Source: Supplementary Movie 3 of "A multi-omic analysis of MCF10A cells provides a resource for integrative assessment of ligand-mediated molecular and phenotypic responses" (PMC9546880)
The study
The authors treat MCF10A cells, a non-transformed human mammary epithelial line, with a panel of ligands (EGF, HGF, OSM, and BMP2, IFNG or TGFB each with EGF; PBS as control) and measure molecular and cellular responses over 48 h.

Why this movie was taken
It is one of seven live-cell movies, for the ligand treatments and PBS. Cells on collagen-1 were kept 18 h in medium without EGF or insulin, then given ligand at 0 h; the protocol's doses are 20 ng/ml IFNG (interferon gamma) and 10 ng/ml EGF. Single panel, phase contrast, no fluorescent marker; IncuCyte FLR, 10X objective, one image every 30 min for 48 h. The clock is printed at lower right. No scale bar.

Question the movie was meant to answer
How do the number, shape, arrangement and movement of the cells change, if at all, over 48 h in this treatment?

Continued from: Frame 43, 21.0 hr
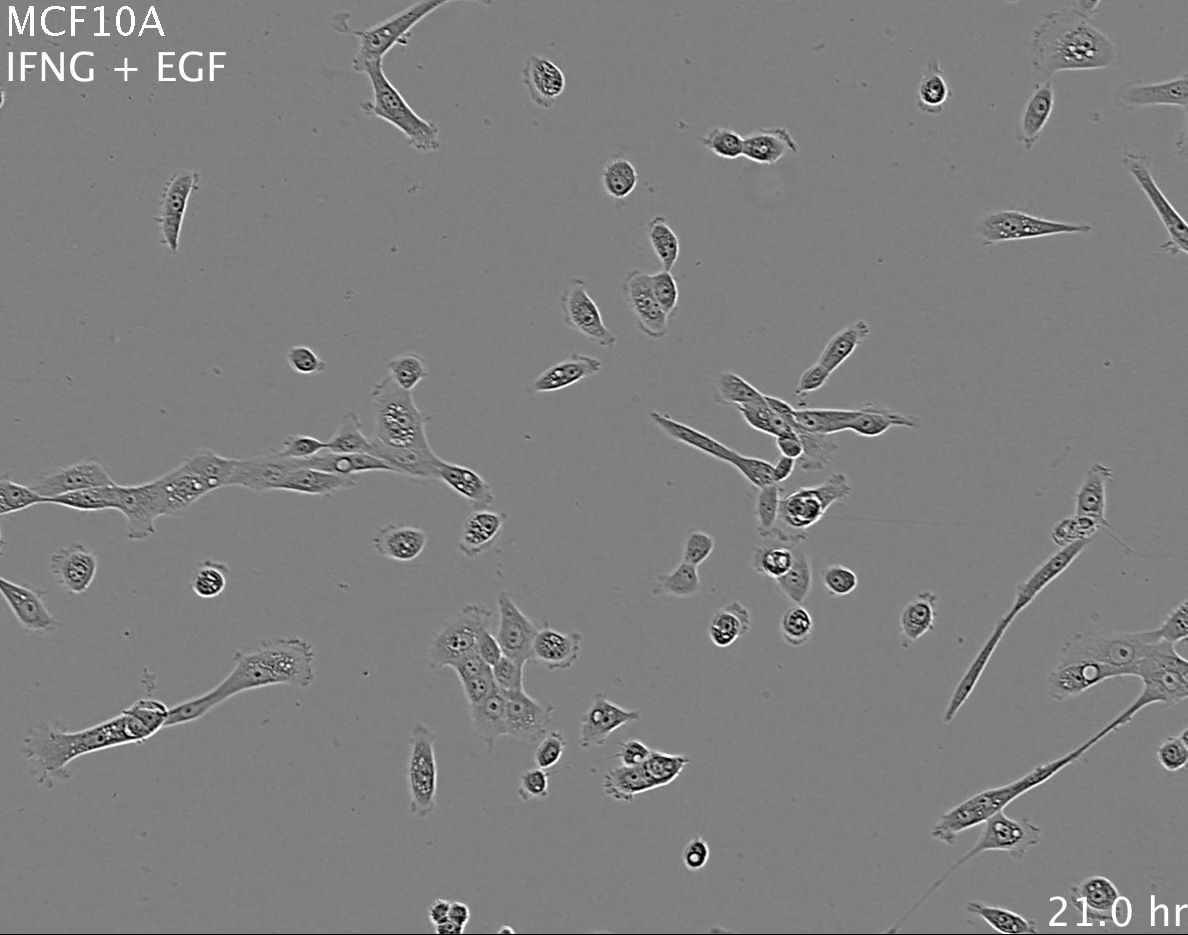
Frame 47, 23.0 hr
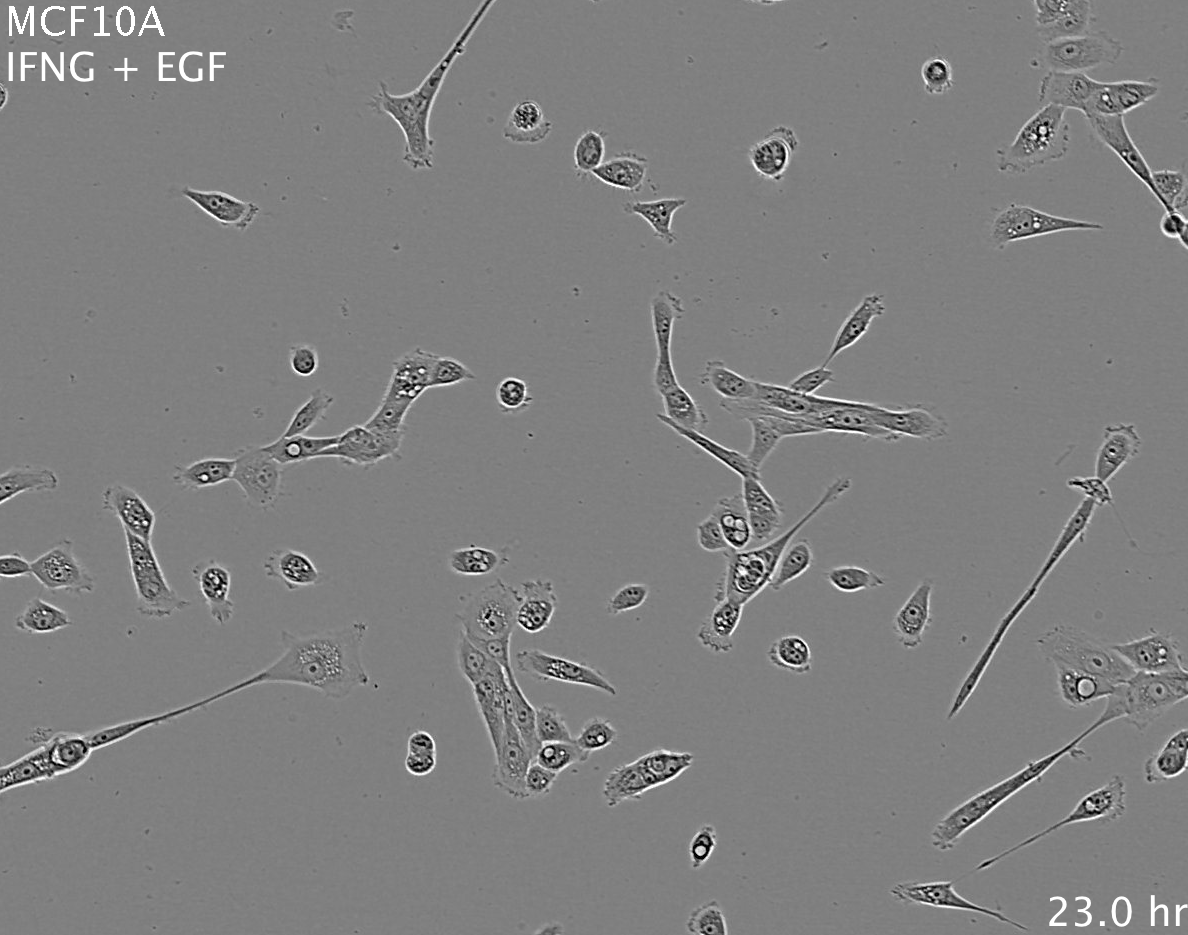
The mitotic burst eases, and the cells mostly stretch, break and rebuild their groups. The left strand's end cell crawls away on a lengthening tether until 22 h, then lets go by 22.5 h. It rounds up while the strand's end pulls back, and is reaching out again by 23 h. The strand also parts further left, consistent with crawling tension exceeding junction strength.

Elsewhere contacts form: a two-cell chain docks on the tip of the central spindle by 22.5 h. The lower island elongates and picks up small cells at its lower end, probably the recent daughters. The vacuolated cell that had docked there leaves by 21.5 h, and another takes up contact at the top, so these attachments are brief.

Above the centre, a joined pair folds together, so that by 23 h a vacuolated cell and its neighbour share one rounded, nested outline. They may be stacked, or one may be enclosing the other.

A single elongated cell left of the island becomes a two-lobed, rounded body by 23 h, probably cytokinesis. Paired round bodies at the upper-right edge suggest another division. No death is clear, and IFNG's contribution remains unresolved.

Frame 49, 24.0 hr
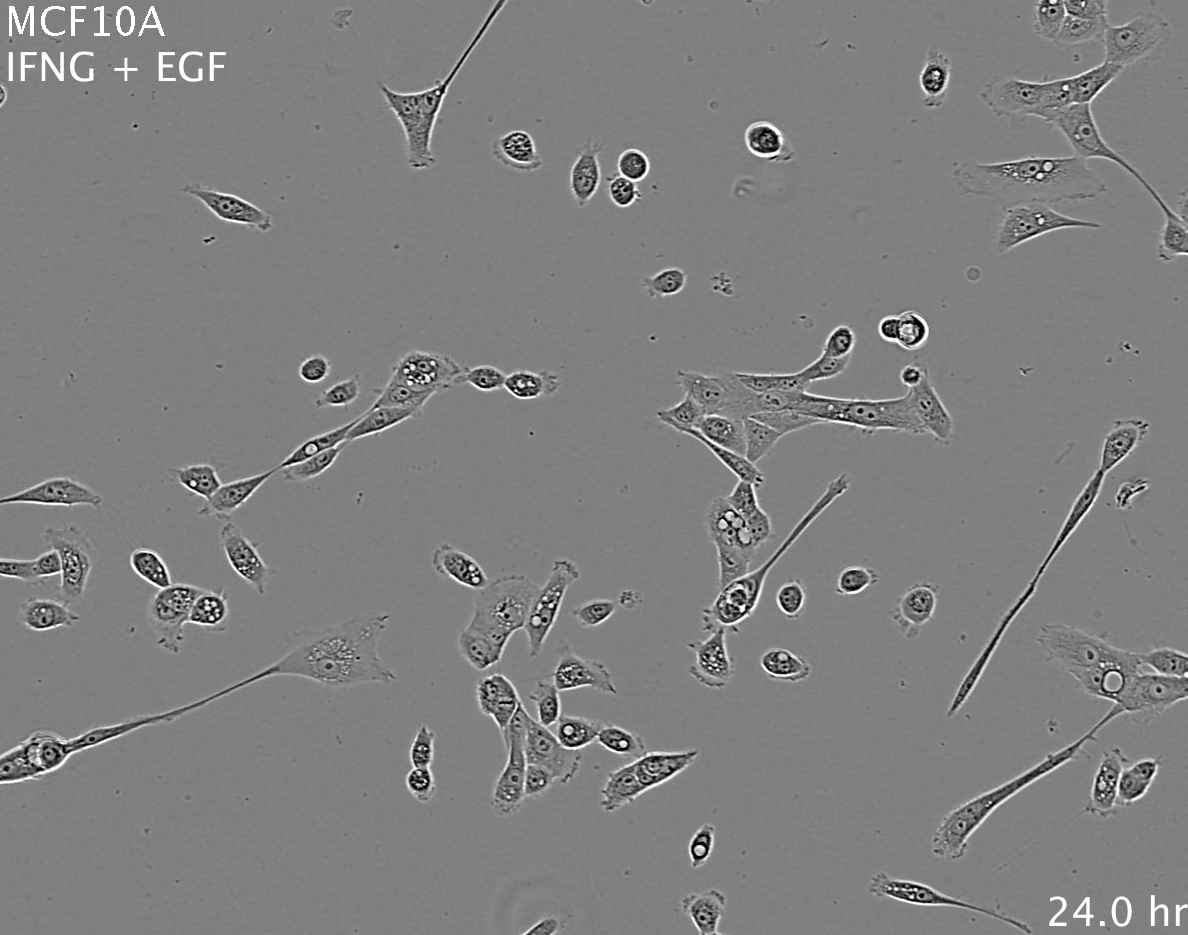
The cells continue the tug-of-war, with some contacts tearing while others gather. The chain docked on the central network stretches to a thin neck at 23.5 h, and by 24 h its outer member has probably let go. A shortened single stands where that cell's leading end had been, while the members nearer the network stay with the main group, so this docking ends in separation. The lower island also fails, splitting into upper and lower groups after 23.5 h, which shows that even its long-lived contacts can part. At lower right, a long-tailed cell retracts by 23.5 h and pairs with a neighbour, which is recruitment, not division.

The two-lobed cell left of the island is now two separate, reaching cells, supporting cytokinesis. Above the centre, a cell tightens into a sphere by 24 h, probably entering mitosis, and the spindle below it has probably shortened up beside it, so this pairing is an arrival and not a birth. The nested pair nearby has become a refractile sphere, consistent with stacking or with one cell inside the other.

A refractile round pair appears above the network without an obvious parent, probably settled from the medium, so counting it as proliferation would be unsafe.

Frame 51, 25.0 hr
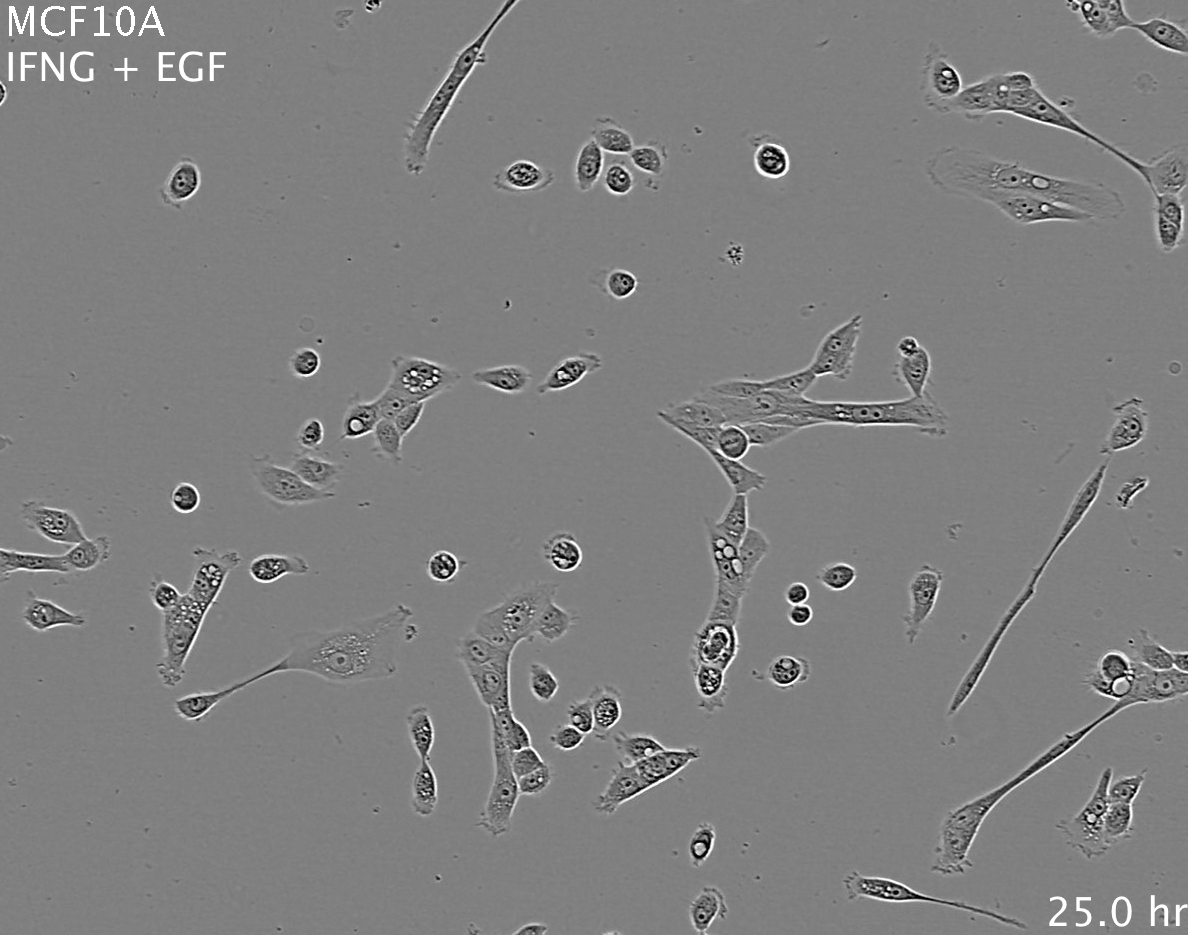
The cells enter a second, stronger wave of mitosis, probably delayed cycles driven by EGF. The round cell in the trio above the centre becomes two by 24.5 h, and so does one of the lower-right pair. By 25 h the small round single beside the central group is also two. Members of the left strand and the lower island round up at 24.5 h and are probably replaced by daughters at 25 h, still joined to their groups, and a round member of the central network shows a plate-like bar at 25 h. IFNG is clearly not imposing full arrest, but its effect on rate stays unknown.

Tension also redistributes. The lower island rejoins by 24.5 h, the long cell below the central group collapses, and the tethered lower-left cell loses its outer neighbours and recoils by 25 h. The refractile pair has gone, supporting loose settlement rather than proliferation.

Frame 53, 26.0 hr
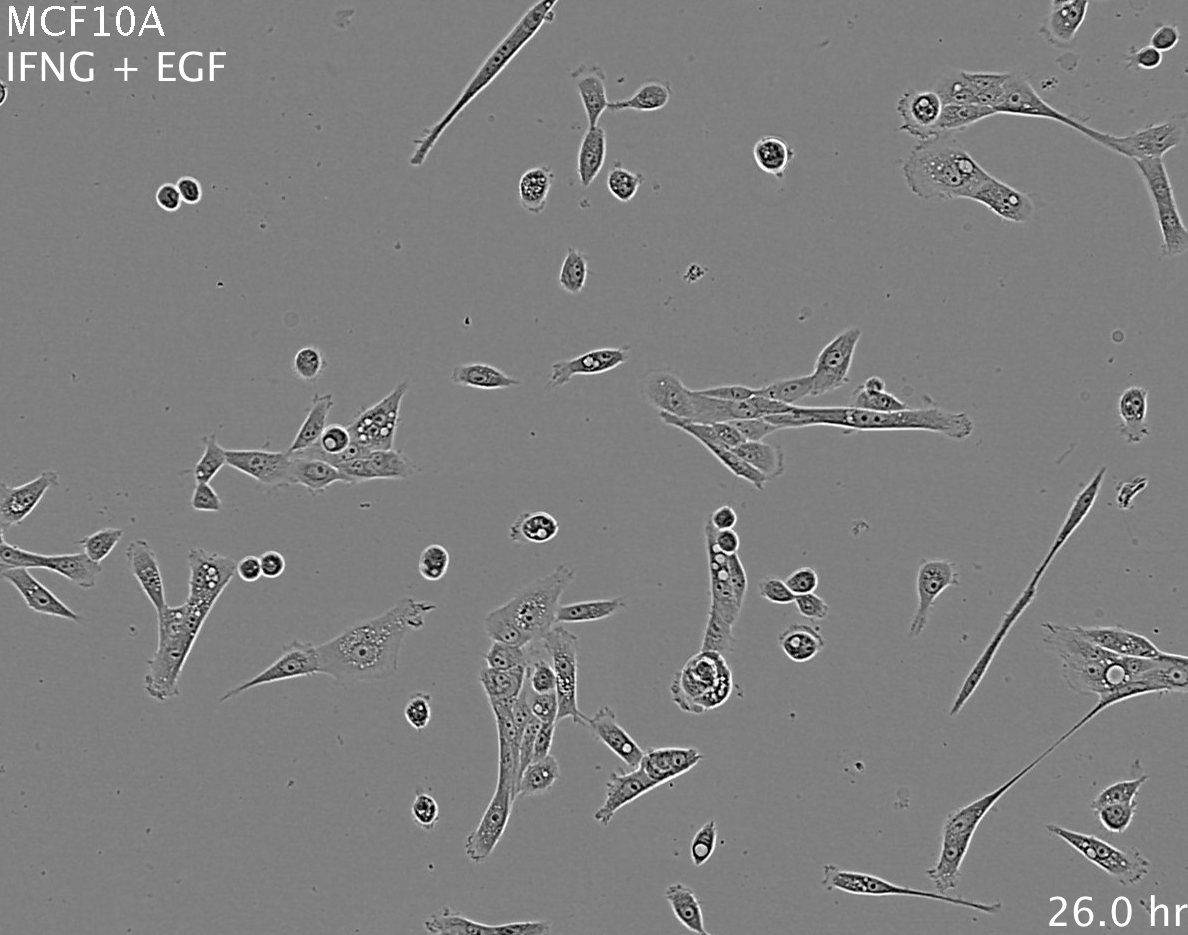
The second mitotic wave continues: the cells complete several divisions within this hour. The round single above the left-hand groups becomes two by 25.5 h, and the daughters respread and join the branched chain by 26 h. Two other singles on the left round up at 25.5 h and each gives way to a round pair at 26 h; so does a round cell near the upper-right edge. The cell capping the lower central strand is probably also replaced by two, and the round cell in the network above by daughters that have flattened in.

The tether between that network and the strand snaps by 25.5 h, while the lower island grows by recruiting small neighbours and a freshly spread granular cell.

At the strand's foot hangs the large cell that has carried nested outlines since time zero, and its vacuolated neighbour presses against it until, at 26 h, the two outlines cannot be separated. The neighbour is probably stacked on it. The older nested structure may be entosis, cell-in-cell invasion known in epithelial cells including breast lines (PMC5505699), but a large vacuole could look alike. Because it predates the ligands, neither can have caused it.

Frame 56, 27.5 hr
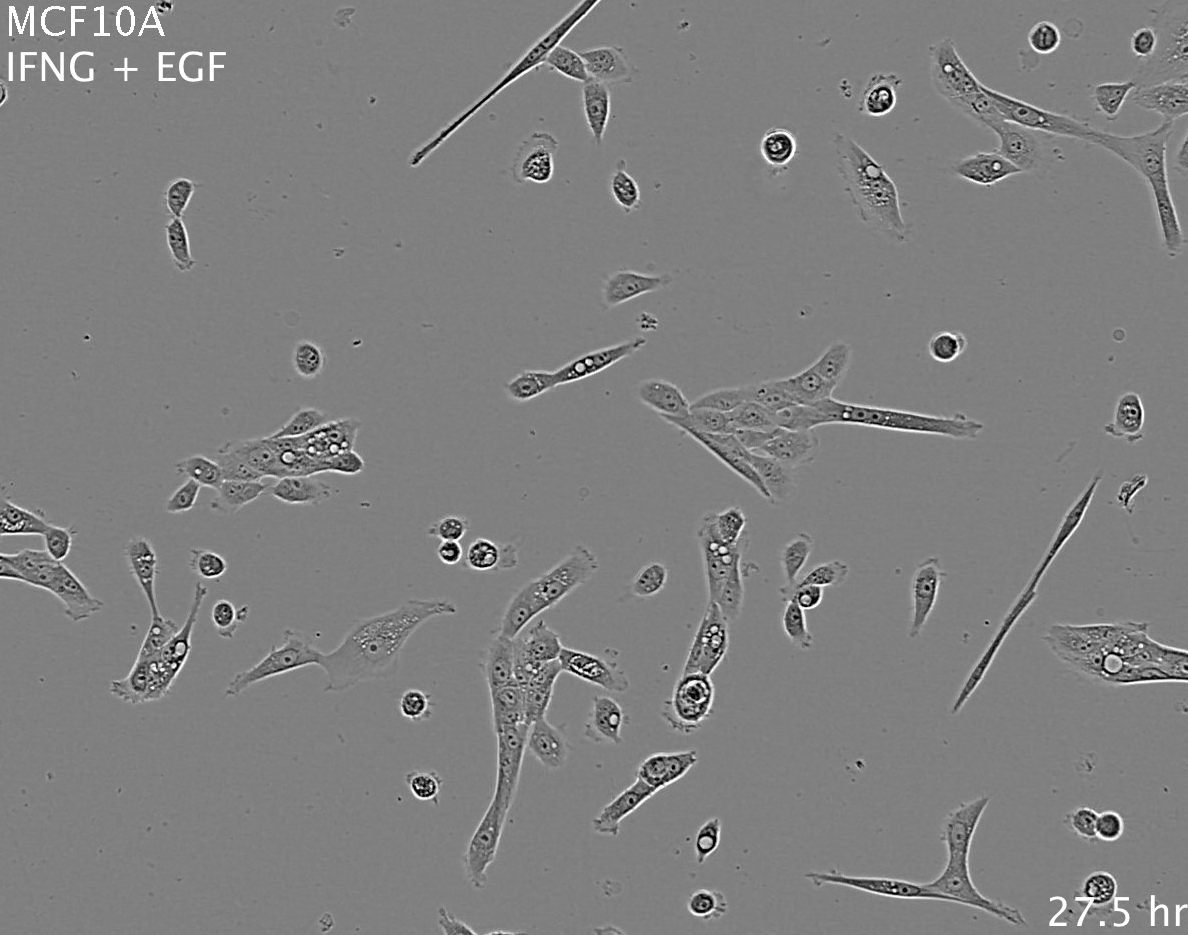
The cells shift from dividing toward respreading and sorting, with fewer new mitoses than in the last hour. The round single above the lower island is two by 26.5 h. In the network to its right, one member rounds at 26.5 h and is probably replaced by daughters that flatten in by 27 h. Earlier daughters diverge: the upper-left pair stretches but stays joined, while the pair beside the left V-shaped group separates, so sister contact is optional.

The vacuolated cell at the strand's foot slides off the large nested body by 27 h and lies between it and the strand at 27.5 h, confirming that it had only been stacked there. The body left behind keeps its own nested outline, so entosis or a large vacuole remains possible there.

Tension still sorts groups. The lower-right tether thins to a thread at 26.5 h and parts by 27 h, leaving a shortened cell that has joined a neighbour. Two of the lower island's outreaching contacts fail, and the left chain compacts. IFNG's contribution remains unresolved.

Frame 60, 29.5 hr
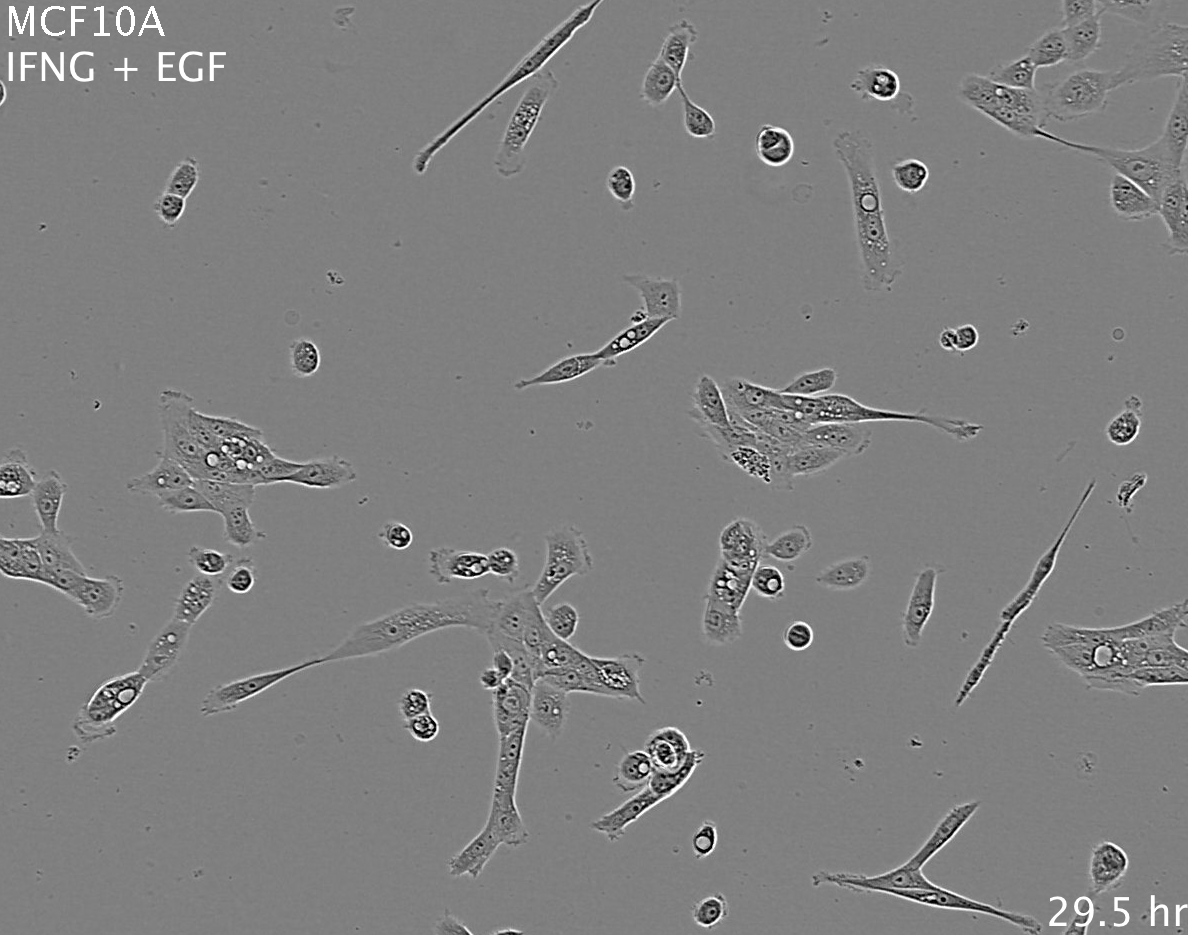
The cells consolidate their groups while divisions continue at scattered sites. The broad lower-left cell docks on the lower island by 29 h and is pulled into it by 29.5 h, its partner trailing behind. The vertical strand gives way after 28.5 h and recoils to about 70% of its length by 29 h, again the behaviour of a cable under actomyosin tension.

The large nested body stays intact as it drops from the strand and docks on the spindle pair, with separate inner bodies at 28.5 h. That makes cell-in-cell structure likelier than stacking, though large vacuoles remain possible. The refractile sphere above the centre also keeps an inner crescent and, at 29.5 h, a clear inner partition, so it too probably holds more than one cell.

The round single right of the central network becomes two by 28 h, and a single beside the shortened strand shows a metaphase-like bar at 29.5 h. Two round cells left of the island have simply met.

At the central network's edge, a spindle cell seems replaced by a dense, granular body at 29.5 h, perhaps apoptotic blebbing, or just contraction. One frame cannot decide, nor assign it to IFNG.

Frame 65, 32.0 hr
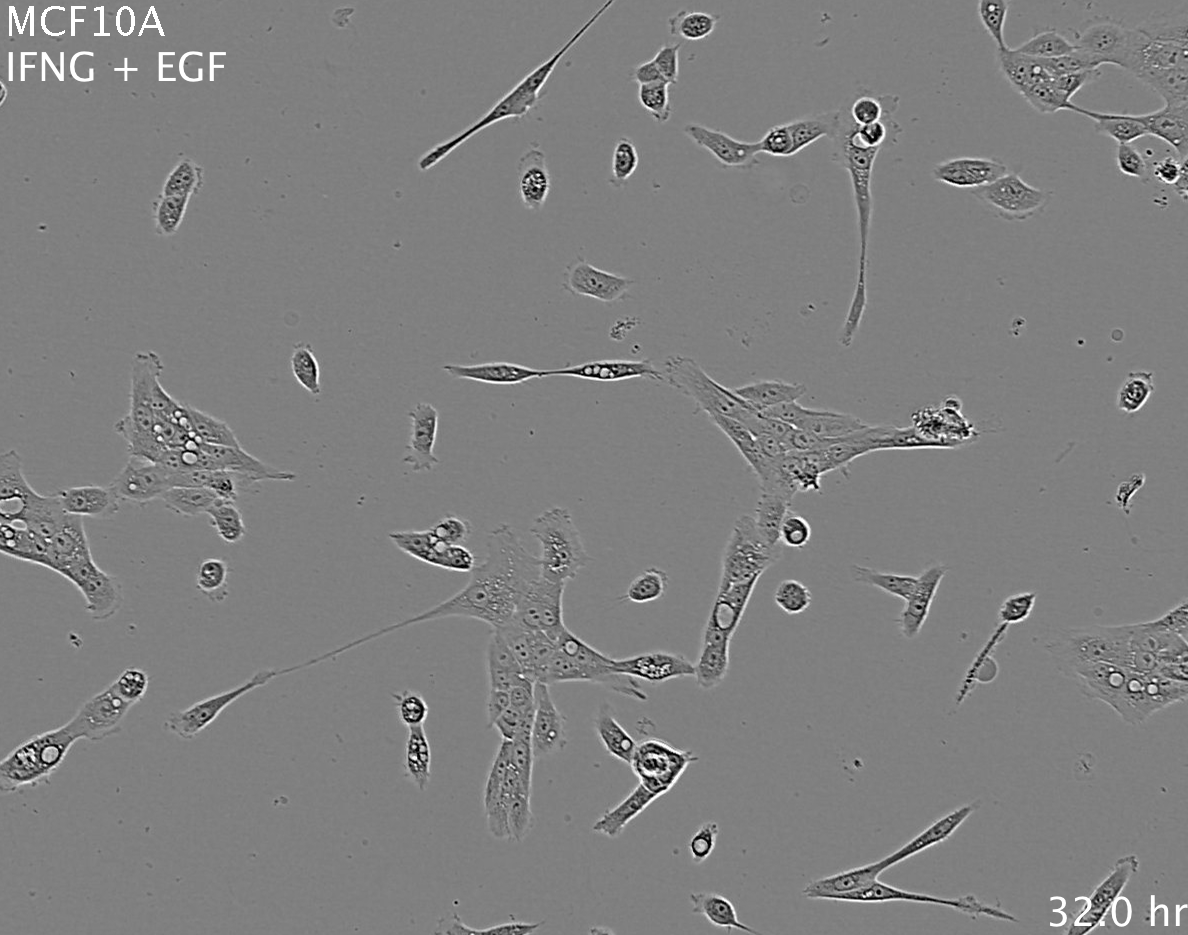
The cells merge their groups into one continuous network, while the first convincing deaths appear. The shortened strand bridges to the central network by about 31.5 h and meets the lower island's outreaching vacuolated cell by 32 h. The spindle pair, having shed its third member, reaches the network's tip as well. The broad lower-left cell stays joined to its partner by a lengthening tether, so junctions can still carry sustained pull.

Division continues. The single with the metaphase-like bar is two by 30 h, although its daughters become hard to separate by 31.5 h; overlap or failed cytokinesis are both possible. An upper single divides by 30.5 h, and its daughters have flattened by 32 h. The nested sphere opens into three bodies at 30 h: two spread apart by 31 h while a round, vacuolated one stays between them. Probably the outer cell divided and freed an inner one, though a three-way division is possible.

The dense body on the network's edge never respreads, favouring death over contraction. The long, taut cell at right turns beaded, collapses by 30.5 h and then lies motionless. On the network's outer arm an elongated vacuolated member, and the round cell that had just landed on it, give way to a large blebbing mass by 32 h. Another fragmenting cell lies beside the upper-right group. IFNG can promote apoptosis in other epithelia, but its role here is unproven.

